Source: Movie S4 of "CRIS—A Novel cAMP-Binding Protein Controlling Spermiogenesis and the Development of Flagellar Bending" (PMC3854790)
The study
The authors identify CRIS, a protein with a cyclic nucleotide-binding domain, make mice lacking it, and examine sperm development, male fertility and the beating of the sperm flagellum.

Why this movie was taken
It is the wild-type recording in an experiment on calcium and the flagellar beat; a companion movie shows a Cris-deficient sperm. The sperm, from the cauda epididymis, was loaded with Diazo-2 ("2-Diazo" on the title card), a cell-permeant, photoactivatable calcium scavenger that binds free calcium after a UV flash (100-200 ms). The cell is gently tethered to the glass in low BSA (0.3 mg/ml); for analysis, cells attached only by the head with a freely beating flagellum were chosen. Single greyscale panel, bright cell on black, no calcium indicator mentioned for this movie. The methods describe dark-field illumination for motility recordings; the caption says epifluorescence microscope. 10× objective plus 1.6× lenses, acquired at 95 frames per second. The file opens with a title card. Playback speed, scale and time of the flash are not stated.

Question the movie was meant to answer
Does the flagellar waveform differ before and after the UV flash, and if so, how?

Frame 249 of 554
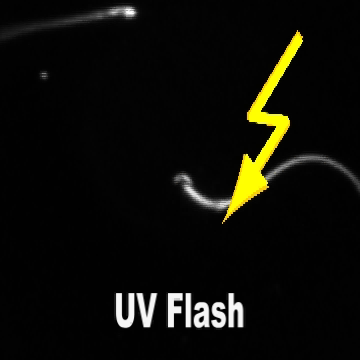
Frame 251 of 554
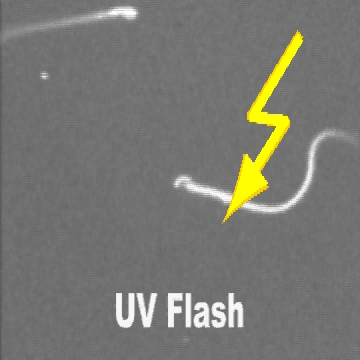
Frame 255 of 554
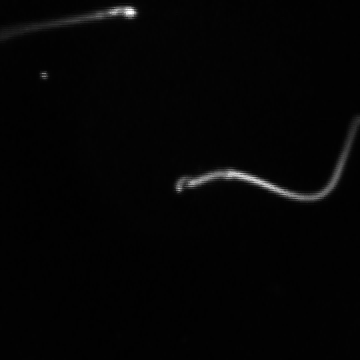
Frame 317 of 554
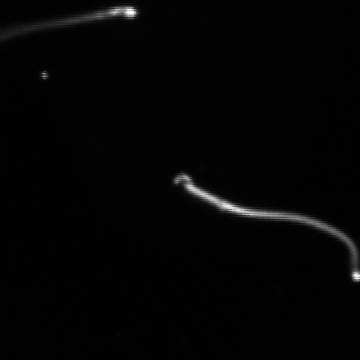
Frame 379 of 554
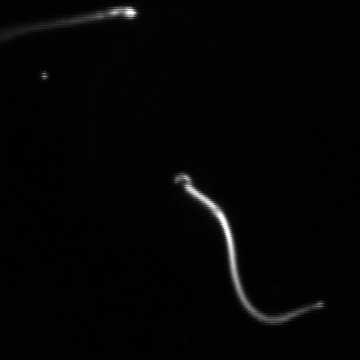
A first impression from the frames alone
The UV flash removes mainly one of the two basal bends: anti-hook is lost, pro-hook persists. Seen: before the field-wide light (frames 250-254) the base swings strongly both ways, for example anti-hook at 219, 232 and 249 and pro-hook at 107 and 134. Afterwards pro-hook basal bends remain (274, 329, 371, 511, 553), while the opposite phase shows a nearly straight or weakly curved midpiece (302, 343, 427, 441). Earlier measurements gave anti-hook about 40 degrees before and 7 after, and pro-hook about 37 before and 31 after. Inference: the flash acts on one direction of doublet sliding near the head and does not simply weaken the motor. The basal beat becomes less symmetric, the reverse of the simple expectation for calcium removal. Calcium was not measured and there is no UV-only control, so photolysed Diazo-2 is a plausible cause but not a proven one.

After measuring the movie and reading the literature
UV flash removes mainly one sperm-tail bend
In one normal and one mutant mouse sperm, a light flash meant to activate a calcium-binding chemical made the tail base bend much less away from the side of the hooked head but about as much as before toward it, a loss of one-sidedness that the source paper already plotted.

Two things could not be tested: whether UV alone does this, and what calcium did in this cell. The cause is therefore inferred. What is seen comes from one wild-type and one Cris-deficient sperm.

A mouse sperm head carries a hook, so each bend at the tail base is pro-hook or anti-hook. The first reader saw the anti-hook bend lost after the flash while the pro-hook bend persists. The direction is right. The wild-type anti-hook extreme falls from about 60 to 18 degrees, while pro-hook goes from 45 to 40; pre-flash halves differ by less than 3 degrees. The loss is not total and partly reverses, to 28 degrees. One cited frame, 134, was put on the wrong side.

Obvious artefacts do not explain it. The head shows the same face, bends still travel from base to tip, and other arc windows agree. In Movie S5 anti-hook falls from 95 to 23 degrees with pro-hook unchanged at 65, though its visible flash was shorter and its hook side is harder to read.

Some measurements cut the other way. In the first second the pro-hook peaks also dip, from 41 to 31 degrees. Farther along the tail both sides shrink, the pro-hook side more. A slow drift in the same direction preceded the flash. My mutant index does not match the published mutant trace. The wild-type cell's rotation reverses, but the mutant, with the same bias, appears to turn the other way, so rotation is not used as support.

The interpretation is partly supported. The paper did measure calcium: Fluo-8 fell about 40% in a representative wild-type trace. It plots this effect as an asymmetry index, positive for anti-hook, whose wild-type mean (n = 24) falls to near zero; a few cells go the other way. My index for this movie falls from 0.30 to 0.03 rad, near the wild-type trace in Fig 6F. The beat as a whole thus becomes more symmetric, as expected; 'less symmetric' holds only for tangent bend within the base. Loss of one sliding direction cannot be told from a pro-hook shift plus a smaller swing.

What the paper leaves out is small: the two bends taken separately. Ciona work already ties calcium to bend direction (PMC10061002). The finding is real, already in the source paper in its main content, and of modest interest.

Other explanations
(1) UV itself changes the beat: 12%. For: no UV-only control, and beat frequency also rises. Against: the paper's dye-reported calcium fall, in other cells. The group later published a wild-type UV-flash video (PMC4298566, Video 1), but the text I read gives no asymmetry and I did not see the video. (2) Photoproducts or loading without calcium binding: about 5%; untested. (3) Artefact of hook label, tracing or sparse sampling: under 3%; checks speak against it for WT, less firmly for the mutant. (4) Equal weakening of both bends: rejected for the basal bend, since pro-hook extremes barely change; weakening plus an offset is not excluded. (5) Selective loss of sliding in one direction, the first reader's mechanism: not separable from (4) with these data.

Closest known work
Nearest: PMC3854790 (source, opened): same experiment, anti-hook asymmetry falls after Diazo-2 photolysis. What is left as new is only the split into two basal bends (one falls, the other nearly constant) and the WT rotation reversal. 
PMC10061002 (Ciona, passages opened): calcium sets the direction of the first bend, and high calcium attenuates reverse-bend sliding; differs in species, demembranated cells and caged ATP. 
PMC10879342 (passages opened): BAPTA-AM lowers mouse sperm motility and head displacement; no bend-side analysis in what I read. 
PMC4298566 (passages opened): same lab, WT tethered sperm with a 200-ms UV flash; asymmetry not reported in what I read. 
PMC4354980 (passages opened): waveform asymmetry and rolling in mouse sperm; no flash chelation found.

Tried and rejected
Aliasing as cause (base-to-tip phase kept). Arc window and subsampling. Hook flip in WT. Pre-flash drift as the whole cause (7 degrees before versus a 20-degree step). Bends in frames 238-254 not used, because the arrow graphic breaks the trace. Rotation as independent support: dropped, because the mutant also has an anti-hook bias before the flash yet, by eye in stills, turns the other way; its measured rotation failed from unwrapping and a short trace.

